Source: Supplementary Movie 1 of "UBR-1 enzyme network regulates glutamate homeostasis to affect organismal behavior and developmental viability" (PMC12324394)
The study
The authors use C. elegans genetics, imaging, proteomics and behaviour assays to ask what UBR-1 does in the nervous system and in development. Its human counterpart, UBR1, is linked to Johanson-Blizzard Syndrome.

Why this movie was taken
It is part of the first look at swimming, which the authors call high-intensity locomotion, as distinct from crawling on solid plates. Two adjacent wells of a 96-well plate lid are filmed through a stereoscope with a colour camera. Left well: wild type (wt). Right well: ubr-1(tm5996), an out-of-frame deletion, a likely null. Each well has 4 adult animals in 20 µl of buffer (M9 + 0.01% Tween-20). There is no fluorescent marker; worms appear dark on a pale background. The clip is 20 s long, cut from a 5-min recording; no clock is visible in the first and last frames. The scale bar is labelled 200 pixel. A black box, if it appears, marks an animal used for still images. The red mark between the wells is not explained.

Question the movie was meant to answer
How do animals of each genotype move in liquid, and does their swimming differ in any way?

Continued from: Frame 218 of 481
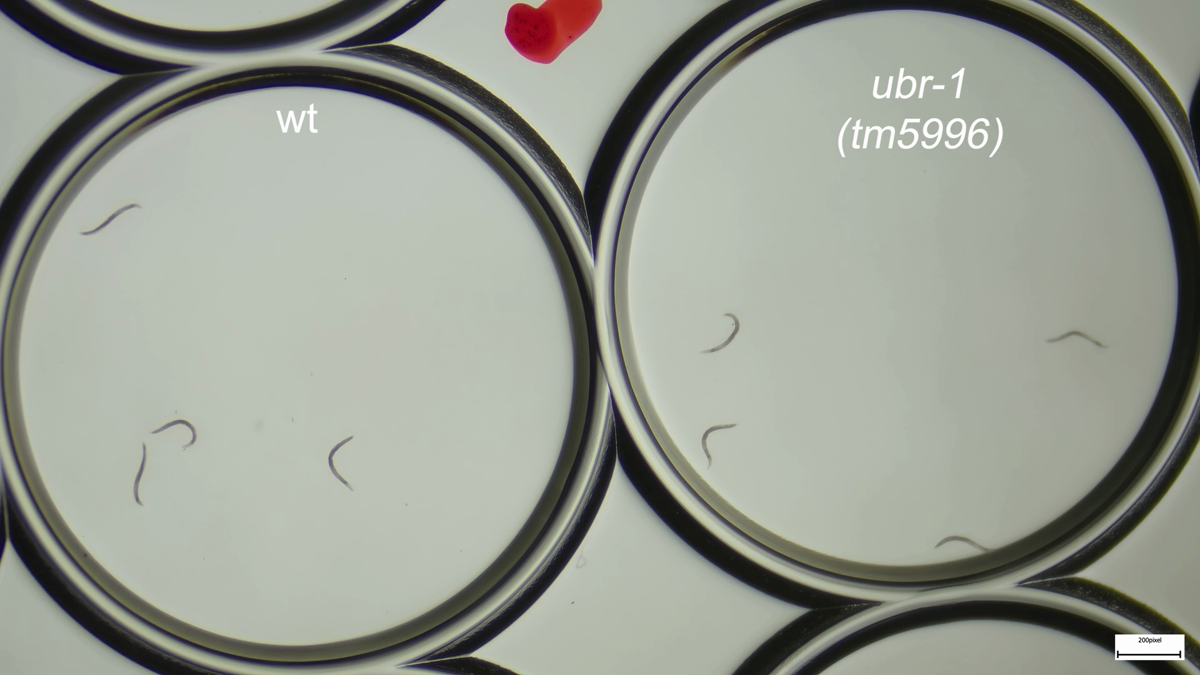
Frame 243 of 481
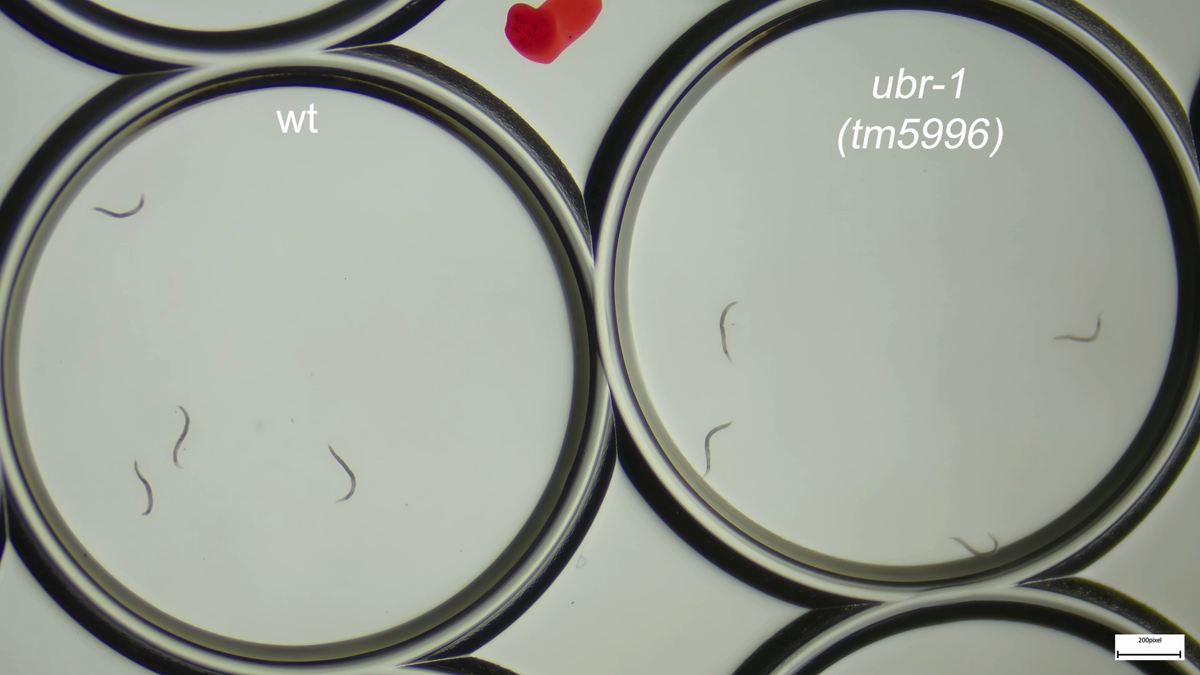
The upper left-hand *ubr-1* animal has now bent to both sides while swimming backward. Its second C forms at the tail, tightens at mid-body and reaches the head after about 0.7 s, and a bend to the first side then starts again at the tail. Successive same-sided tail bends are nearly 3 s apart, more than three times its forward cycle, and it moves tail-first at about half its forward speed. Both half-strokes are slow, so its fault is not permanently stronger dorsal or ventral muscle. Slow alternation of the motor neurons or premotor drive used for reversing could do this, though wild-type worms make no comparable reversal in this well.

Forward swimming is much less affected. The mutant nearest the far wall regains its posture in about 0.7 s, within the 0.6–0.8 s of the wild-type worms; the lowest does so in roughly 0.7–0.8 s, though the well edge partly obscures it. The lower left-hand mutant needs about 0.9 s.

One wild-type worm, the upper of the close pair, curls almost closed, then opens within about 0.2 s into an S with its body axis turned, which fits a promptly terminated turn.

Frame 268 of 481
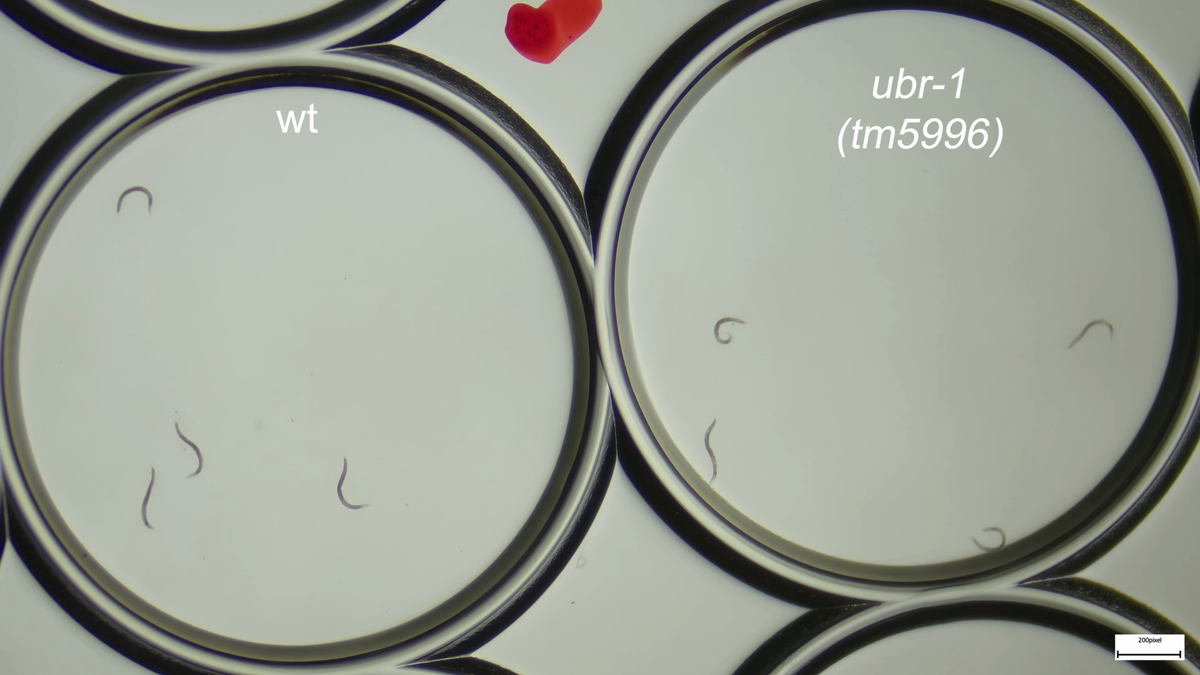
The backward wave of the *ubr-1* animal reaches its head and begins to accumulate there. In the upper left-hand mutant, a bend that starts at the tail end passes mid-body and, after about 0.7 s, has tightened into a near-closed hook at the head. This C faces opposite to the one it just left. Because the curl tightens as it goes, its muscles are contracting, not idling. It could be one more slow backward stroke, or the start of the deep head bend that in other work ends long reversals (PMC3614513).

The other mutants keep swimming forward. The one nearest the far wall and, as far as the well edge allows, the lowest cycle in 0.7–0.8 s, near the 0.6–0.8 s of the wild-type worms, which alternate without coiling. The lower left-hand mutant is slowest, at about 1 s.

The two mutants that coiled most early on now alternate, while a different one reverses. Slow or held bends thus come and go in individuals, rather than marking fixed damage in particular animals.

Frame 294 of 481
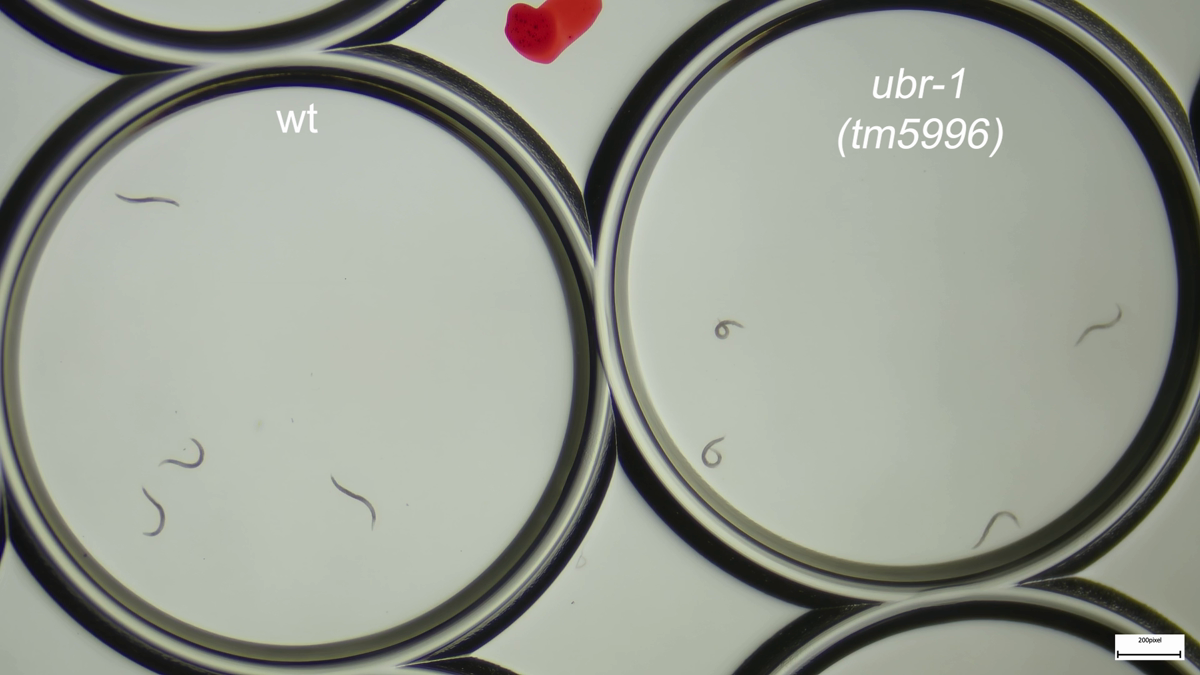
The *ubr-1* reversal ends in a deep head curl. The upper left-hand mutant winds its head end into a loop and keeps it for the full 1.1 s, more than one and a half wild-type cycles, while its tail end stays nearly straight. No new bend starts at the tail, so backward swimming has stopped. In other work, long reversals usually end in such a deep head bend, an omega turn, which is made to the ventral side (PMC3614513). The curl here probably serves the same purpose, but it is held unusually long; prolonged excitation of head and neck muscle, or weak inhibition of it, would fit.

The lower left-hand mutant, until now a regular or slightly slow forward swimmer, keeps one bend for about half a second and tightens its head end into its own loop. It has not been swimming backward, so head curls can also interrupt forward swimming. The other two mutants cycle in 0.7–0.8 s, close to the wild type.

One wild-type worm also curls nearly closed, but starts opening within about 0.2 s, so release again differs more than bending depth.

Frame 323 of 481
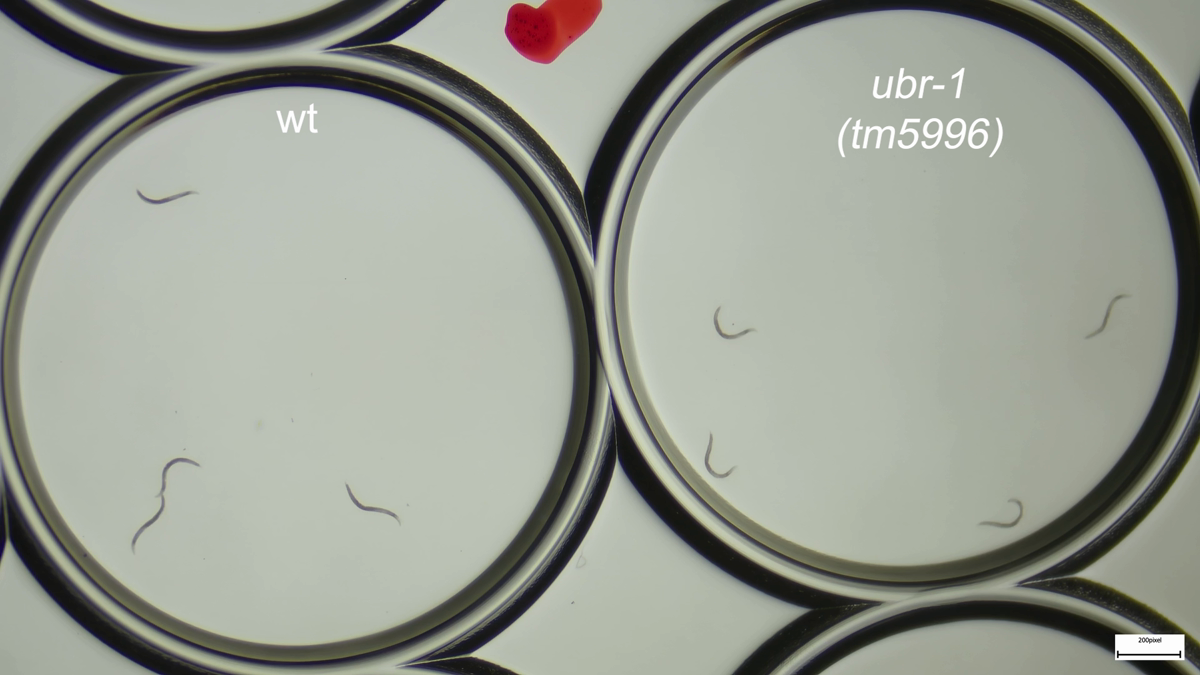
The upper left-hand *ubr-1* animal leaves its reversal facing a new way and starts to bend from the head again. Its loop stays nearly closed for roughly another 0.2 s and then opens through a shallow S, with the head now pointing roughly a right angle away from its earlier course. A C then begins at the head. The sequence of reversal, deep head curl and forward restart is a reorientation, so the long loop was probably its turning phase rather than a failure of swimming alone.

The lower left-hand mutant unrolls within about 0.2 s, so its loop was brief. It then makes an opposite bend of ordinary depth, but needs about 1.2 s to regain a similar hook. Release therefore does not restore full speed at once.

The other two mutants repeat in about 0.8 s. So does the close wild-type pair, whose ends meet twice about 0.8 s apart, while the isolated wild-type worm at the top of its well needs only about 0.6 s. The pair's shared, slower period could reflect contact feeding into stretch sensing, which makes neighbours another possible influence on rhythm besides genotype.

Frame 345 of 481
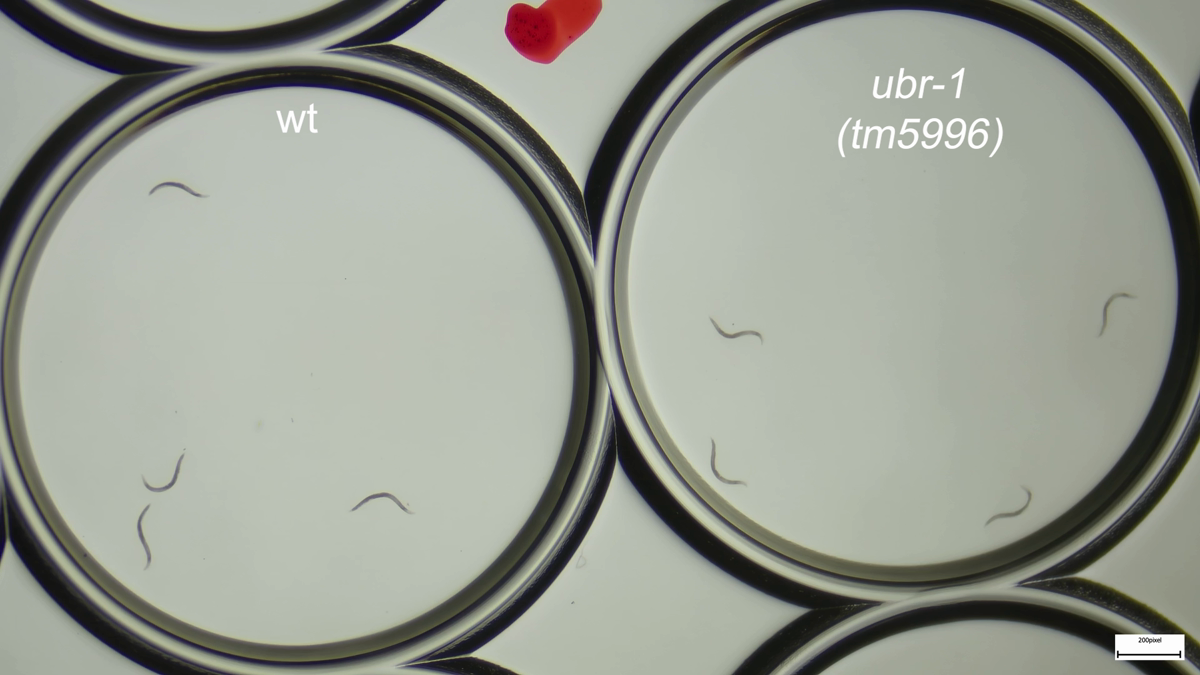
The *ubr-1* animal that reversed has recovered a working forward rhythm. The upper left-hand mutant opens its C, bends the opposite way, returns to a deep same-sided bend after about 0.8 s and begins releasing it within 0.2 s. Its bends again run from head to tail and it moves head-first. One animal thus beats more than three times faster forward than it did backward, which points to the drive used in each state rather than to lasting damage to muscle.

The mutant nearest the far wall cycles in about 0.8 s. The lower left-hand one again needs about 0.9 s, without looping, as does the lowest. The lowest curls deeply but extends into a shallow S within about 0.2 s, so mutants too can end a deep bend promptly.

The close wild-type pair repeats in about 0.75 s, while the two isolated worms take roughly 0.65 s. This is consistent with neighbours slowing each other's strokes, perhaps mechanically, though individual variation remains possible. It also leaves the faster mutants close to the wild-type range.

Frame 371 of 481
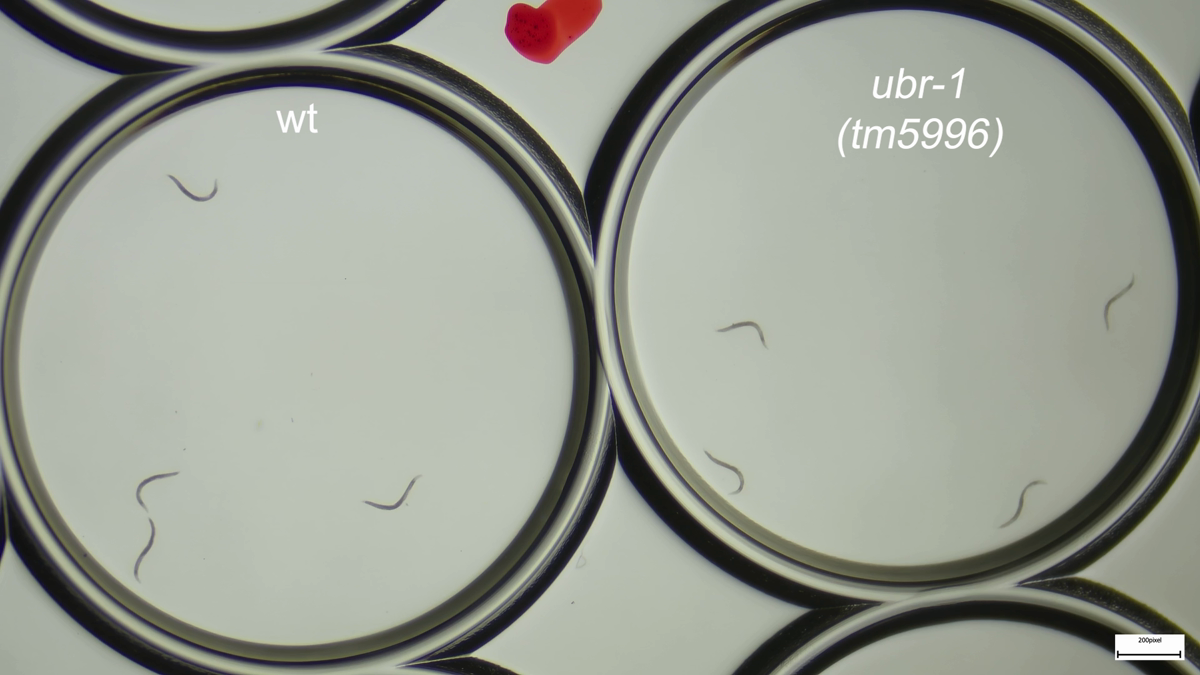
Every *ubr-1* motor circuit alternates through this interval, with no prolonged curl, and recovery now extends to the lower left-hand animal. That mutant had kept cycling slowly after its own loop, but now bends one way, reverses and regains its hooked posture in roughly 0.75–0.9 s. The upper left-hand mutant needs 0.7–0.8 s, and the lowest deep-bends, uncurls within about 0.2 s and cycles in about 0.7 s. The mutant nearest the far wall slows to roughly 0.9 s, mostly by lingering in one hook, so slowing again shifts between individuals. This fits dorsal-ventral handover that probably fluctuates without UBR-1, rather than a lost capacity for fast swimming.

The close wild-type pair and the worm swimming alone in the lower part of the well now all take 0.6–0.7 s. I therefore leaned too much on neighbour contact to explain slower strokes. The isolated upper worm reverses sides too, but makes an irregular, shallow stroke, so its cycle is hard to time here.

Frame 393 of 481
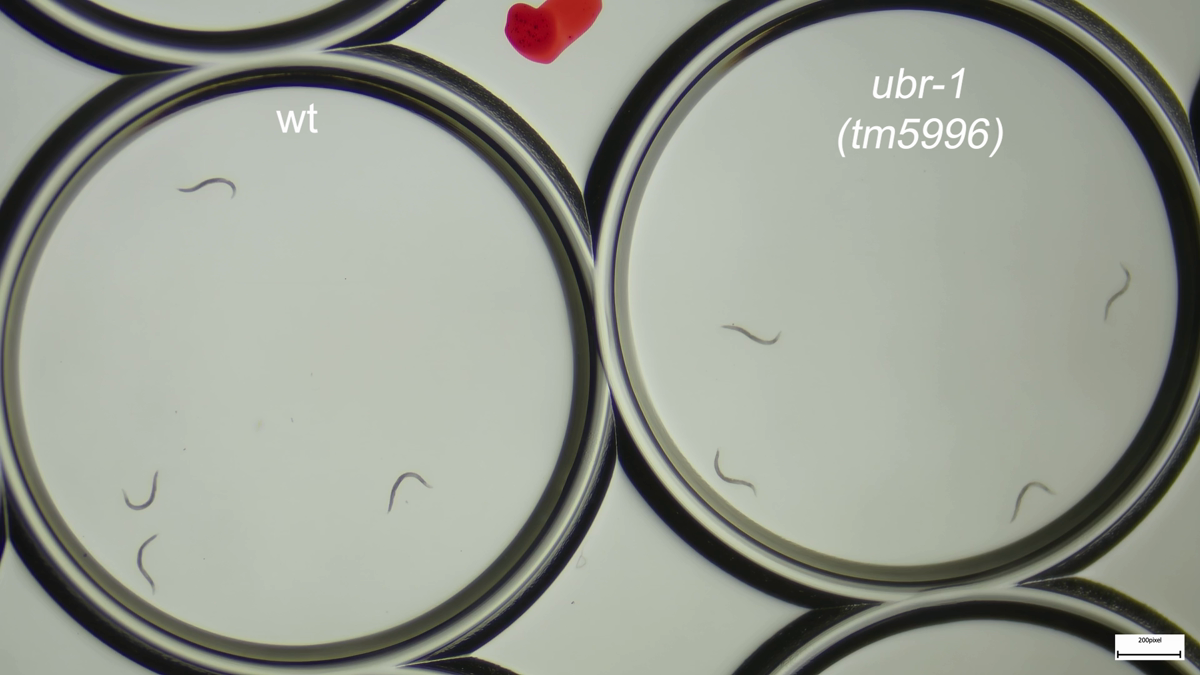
Both circuits alternate freely, and with no worm looping, the gap in pace between genotypes returns. All four wild-type worms regain their postures in 0.6–0.7 s. The close pair keeps this pace while still side by side, so proximity alone does not slow their strokes.

Three *ubr-1* animals, the upper left-hand one, the lowest and the one nearest the far wall, each need about 0.75 s. They bend to both sides without a long stall, so the extra time is probably spread through the stroke, as slightly slower dorsal-ventral handover would predict. The difference is only about a tenth of a second, and wild-type worms have also taken 0.75 s, so single strokes overlap.

The lower left-hand mutant, which had just recovered a faster cycle, slows again. It switches sides, then keeps the new bend for nearly half a second, tightening it into a hook before starting to open, and has not completed a cycle after 0.9 s. Its recovery was therefore brief, consistent with motor drive that fluctuates within individuals.

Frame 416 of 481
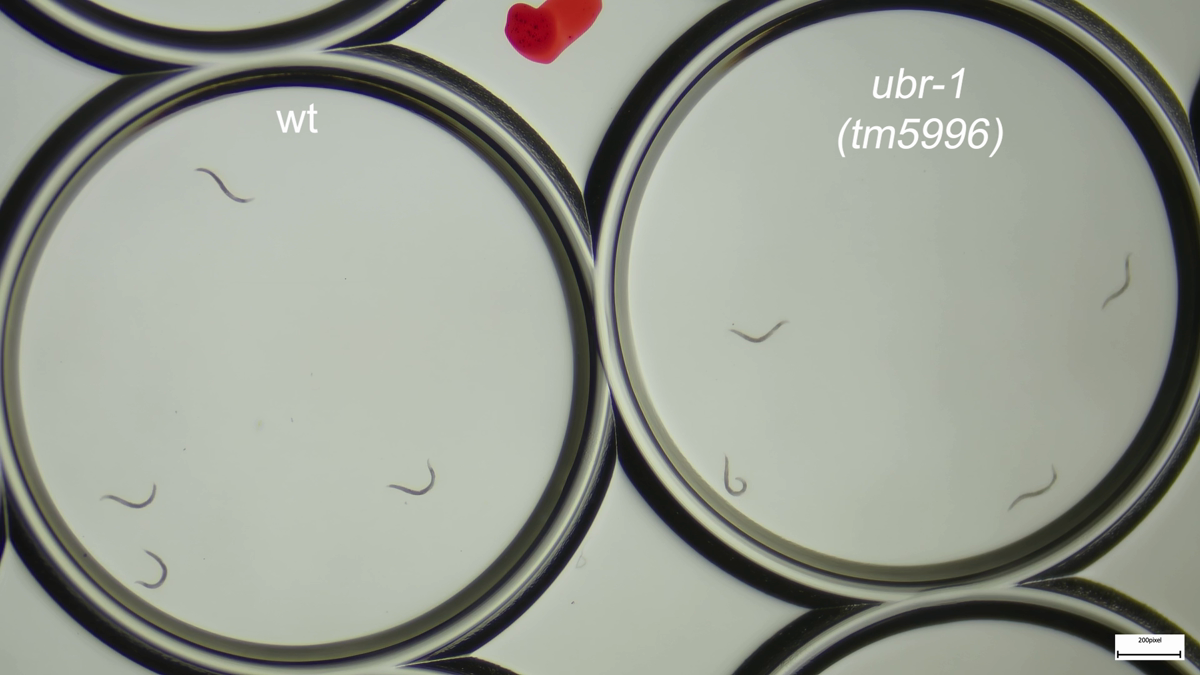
Most *ubr-1* circuits alternate a little more slowly than wild type, but the gap narrows. The upper left-hand mutant and the lowest bend to both sides and regain their postures after 0.7–0.75 s, and the one nearest the far wall after about 0.8 s. Three wild-type worms take 0.6–0.7 s. The fourth, the upper worm of the close pair, takes over 0.8 s because one bend deepens into a loop, which opens within about 0.2 s. A deep turn thus lengthens a wild-type cycle too, though its release is prompt.

The lower left-hand mutant switches sides and back, then, over about a third of a second, concentrates its bend at the head end and tightens it into a loop. The rest of its body stays fairly straight, so the head's bend is probably not being relayed along the body in time; its release is unseen. This repeats its earlier head loop and could be a deep turn, a failure to switch sides, or both.

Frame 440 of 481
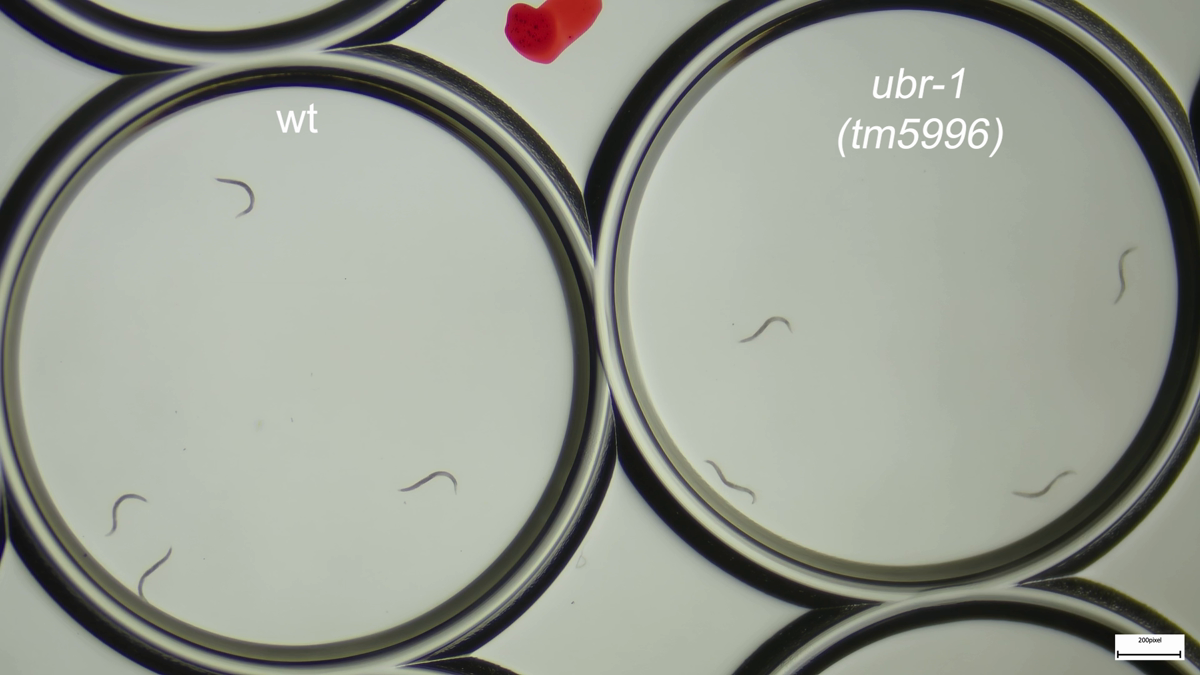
The looping *ubr-1* circuit releases its curl but does not resume swimming. The lower left-hand mutant keeps its head end closed for at least another third of a second, then unrolls over about 0.3 s. The head itself then bends sharply to the other side, so head muscle does switch, but the bend stays at the head while the rest of the body remains a shallow S. Forward progress has stopped. The step that fails is therefore probably the relay of the bend to the body motor neurons, rather than the head's own switch; the start of a pause or a reversal would look similar.

The other mutants alternate without holding. The upper left-hand one and the lowest need 0.7–0.8 s, and the one nearest the far wall roughly the same. The wild-type worms repeat after 0.6–0.75 s, including the one that had just looped, so its deep bend cost no lasting rhythm. In this interval, the stronger contrast is in recovery after curling rather than ordinary stroke period.

